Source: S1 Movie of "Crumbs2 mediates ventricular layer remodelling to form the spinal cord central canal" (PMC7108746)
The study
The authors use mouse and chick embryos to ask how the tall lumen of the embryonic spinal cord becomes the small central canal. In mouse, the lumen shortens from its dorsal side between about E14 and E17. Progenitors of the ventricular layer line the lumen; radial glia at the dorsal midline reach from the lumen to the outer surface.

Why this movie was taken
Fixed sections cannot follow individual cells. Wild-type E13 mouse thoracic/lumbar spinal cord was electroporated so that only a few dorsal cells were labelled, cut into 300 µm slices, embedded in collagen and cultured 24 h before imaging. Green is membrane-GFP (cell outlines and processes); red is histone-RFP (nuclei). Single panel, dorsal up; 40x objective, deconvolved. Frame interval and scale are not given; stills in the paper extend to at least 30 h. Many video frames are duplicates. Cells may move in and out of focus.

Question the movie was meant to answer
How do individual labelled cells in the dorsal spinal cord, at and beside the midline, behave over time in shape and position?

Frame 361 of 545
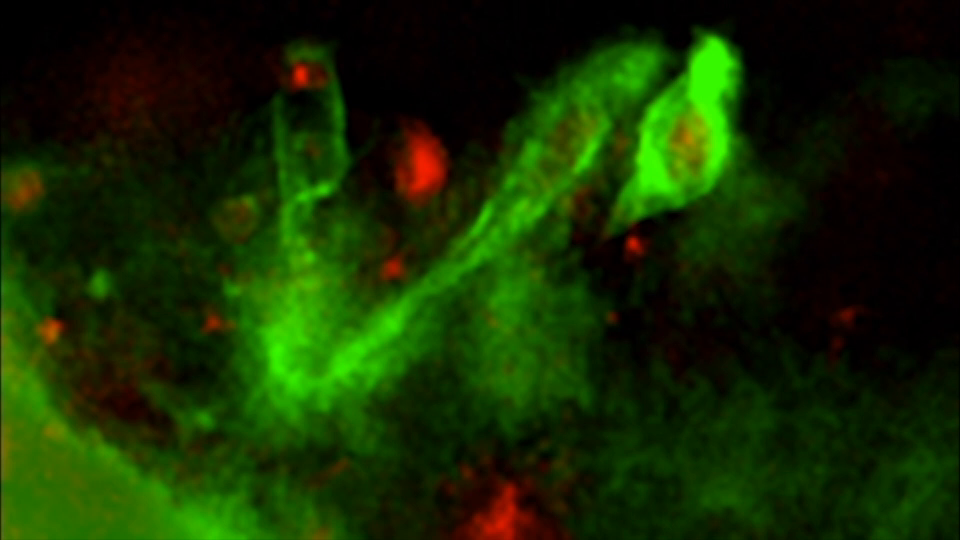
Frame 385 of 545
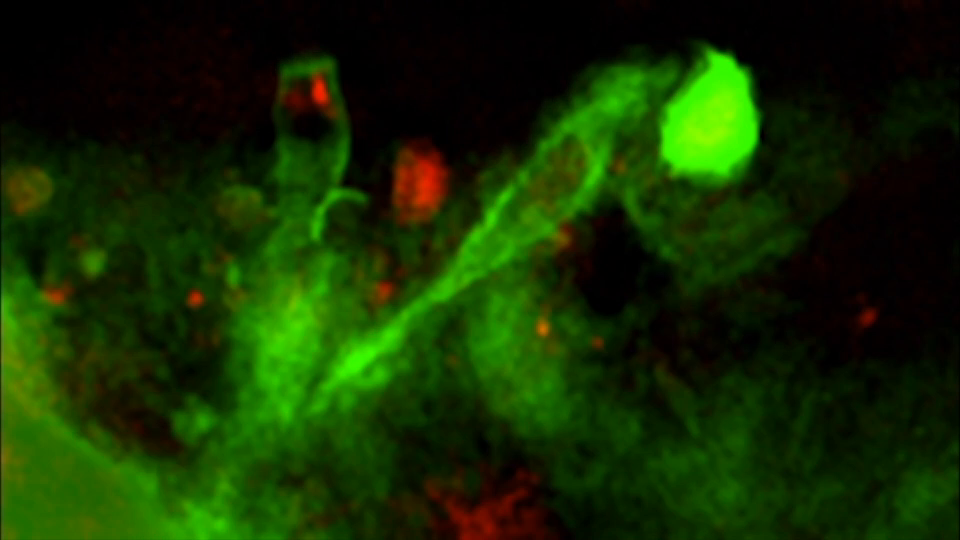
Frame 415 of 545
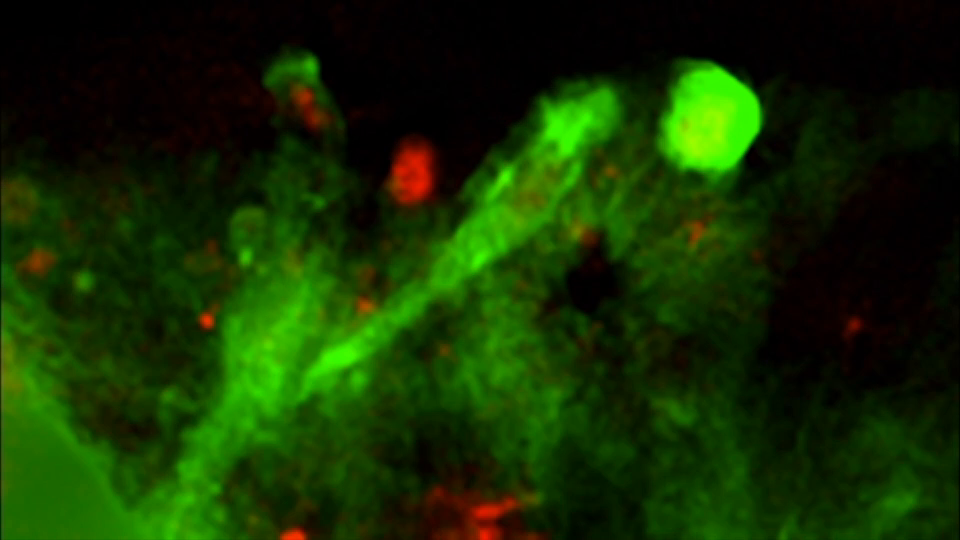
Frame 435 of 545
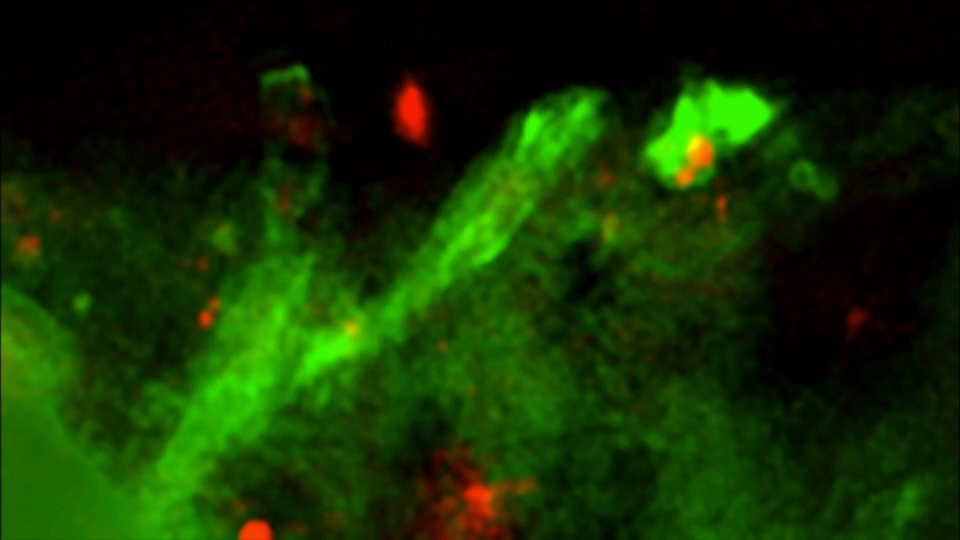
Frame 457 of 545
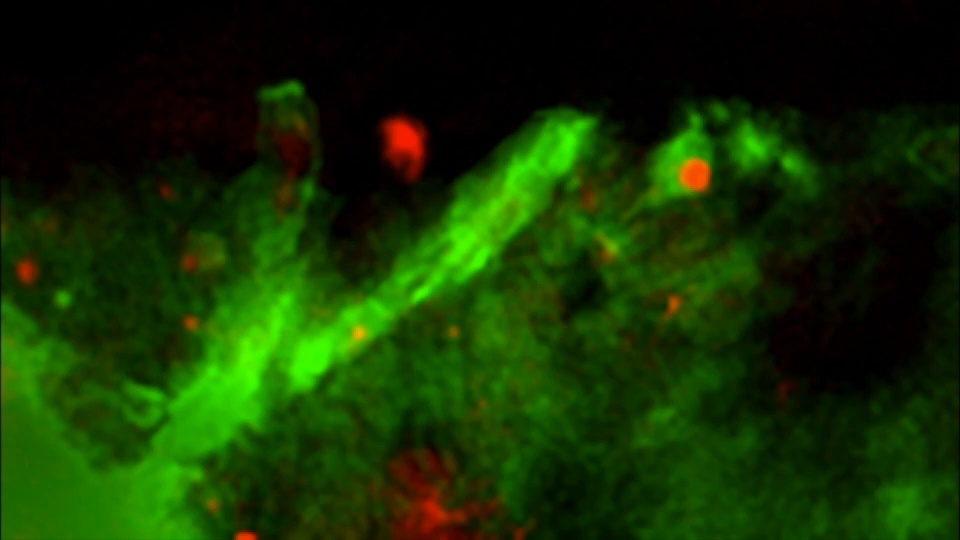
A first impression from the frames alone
Midline process reaches past its neighbour's foot and runs obliquely toward the dense mass. Frames: at 361 the hazy midline process and the club-shaped foot end at about the same ventral level. By 415-450 a continuous membrane-GFP strand joins the midline process to the dense mass, while the club-shaped foot stays behind. The strand slants to one side instead of straight ventrally. Established: roof-plate-derived radial glia are known to stretch while keeping lumen contact. Inference: the foot may follow a lumen tip displaced to one side, be pulled by adhesion to the densely labelled side, or bundle with processes from that side. The oblique path is not explained by simple ventral following.

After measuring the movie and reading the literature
Slanting strand appears below midline glial cell
In one cultured mouse spinal cord slice, a slanting fluorescent strand gradually fills the gap between the foot of a presumed midline glial cell and a bright group of labelled cells, but the movie cannot show whose membrane it is, and the same paper already shows a clearer sideways-reaching midline foot in chick.

Whose membrane makes the strand cannot be decided from this file: that needs a z-stack, a lumen marker or photoconversion. What follows concerns one strand in one mouse slice.

The strand is real as an image change. Between the foot of the presumed midline glial cell and the bright mass at lower left, a gap of 61 of 200 samples at frame 362 shrinks to none by 386 and stays closed apart from a small dip. Lines running straight ventrally or mirrored to the right do not fill in this way, so drift or display gain is unlikely. The club-shaped neighbour's foot moves only slightly as the strand passes it.

The start given by the first reader is late. The front on the midline side advances along the path from about frame 310. Between 326 and 380 that edge moves from sample 59 to 153 while the mass-side edge stays near 161-171. This favours something advancing from the midline, and it counts against my own leading reading. The middle of the gap is the last to become bright, and the mass end brightens too.

Identity is weak for three reasons. The lower 'midline process' is a broad striated fan, wider than the thin process above it. The mass is a textureless plateau whose red level falls by more than half in this window, and the midline body loses texture, so focus may be changing. The authors say mouse endfeet could not be resolved, and their red colouring stops near the lumen tip.

I weakly prefer a bundle of the midline foot and other labelled processes converging on the retreating lumen tip (about 40%). A single sliding foot (about 35%) is nearly as likely, and a mainly focal or deconvolution effect about 20%. The second left neighbour breaks up at 279-309, its stump lying beside the later strand; that vacated space guides the strand is untested, as is adhesion or pull.

A midline foot reaching sideways is already in the source paper. In chick Fig 3C' it bends along the lumen to one neighbour and then the next, and I see that thread in S5 Movie, one cell. S3B' draws another such extension, though in S6 Movie I see only a faint thread. An endfoot following the lumen edge would therefore run obliquely, so the slant is not in itself unexplained. Roof-plate stretching with lumen contact is known in zebrafish and mouse.

What is left as new is a thick, unresolved mouse strand on the side whose neighbours left first. With one slice and no identity, it is a weak instance of the paper's own endfoot behaviour.

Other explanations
1) One midline glial foot sliding down one side of the lumen (about 35%). For: the midline-side edge advances while the mass-side edge is nearly fixed; a chick midline foot reaches sideways along the lumen. Against: width and striations of the fan, brightening at the mass end, the authors' colouring.
2) A pre-existing process entering focus, or deconvolution of a saturated mass, as the main cause (about 20%). For: the last part of the gap closes within about 4-6 acquisitions (368-386), red in the mass falls, midline-body texture falls, the mass is a plateau with a rim; the authors say cells move in and out of focus. Against: club texture is steady, the front moves over some 200 video frames, and the strand persists and thickens.
3) Whole-field drift or display gain: unlikely (under 5%); ventral and mirrored lines do not fill.
4) Traction or specific adhesion to the densely labelled side: cannot be tested here, no probability given.

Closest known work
Nearest: PMC7108746 (source, opened): midline endfoot reaching to one side and ratcheting down, shown in chick. Left as new: only a thick, unresolved mouse strand on the side whose neighbours left first, in one slice.
PMC8395932 (review, opened by passages): stretched roof-plate glia keep contact with the shrinking lumen; in Wls cKO embryos processes extend laterally off the midline and the bundle is thinner and branched. Differs: mutant, not this live event.
PMC3567028 (zebrafish, opened by passages): roof plate stretches about threefold ventrally as the lumen recedes; no one-sided reach in the passages read.
PMC6956438 (mouse ventricular layer attrition): abstract only; a keyword search of the text returned no match.

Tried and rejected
My first wording, that the gap fills 'all at once' along its length, is withdrawn: the thresholded edges in a check show closure mainly from the midline side. My earlier statement that midline-body texture showed no matching change is also withdrawn (4.98 to 3.18). Drift-registered kymographs were rejected because registration follows tissue movement and leaves the strand. Red fiducials wandered by tens of pixels. Bottleneck brightness after 392 is capped by the mass. Texture in the strand area rises only slowly (2.5-2.8 to 3.0-3.5) and does not settle focus.

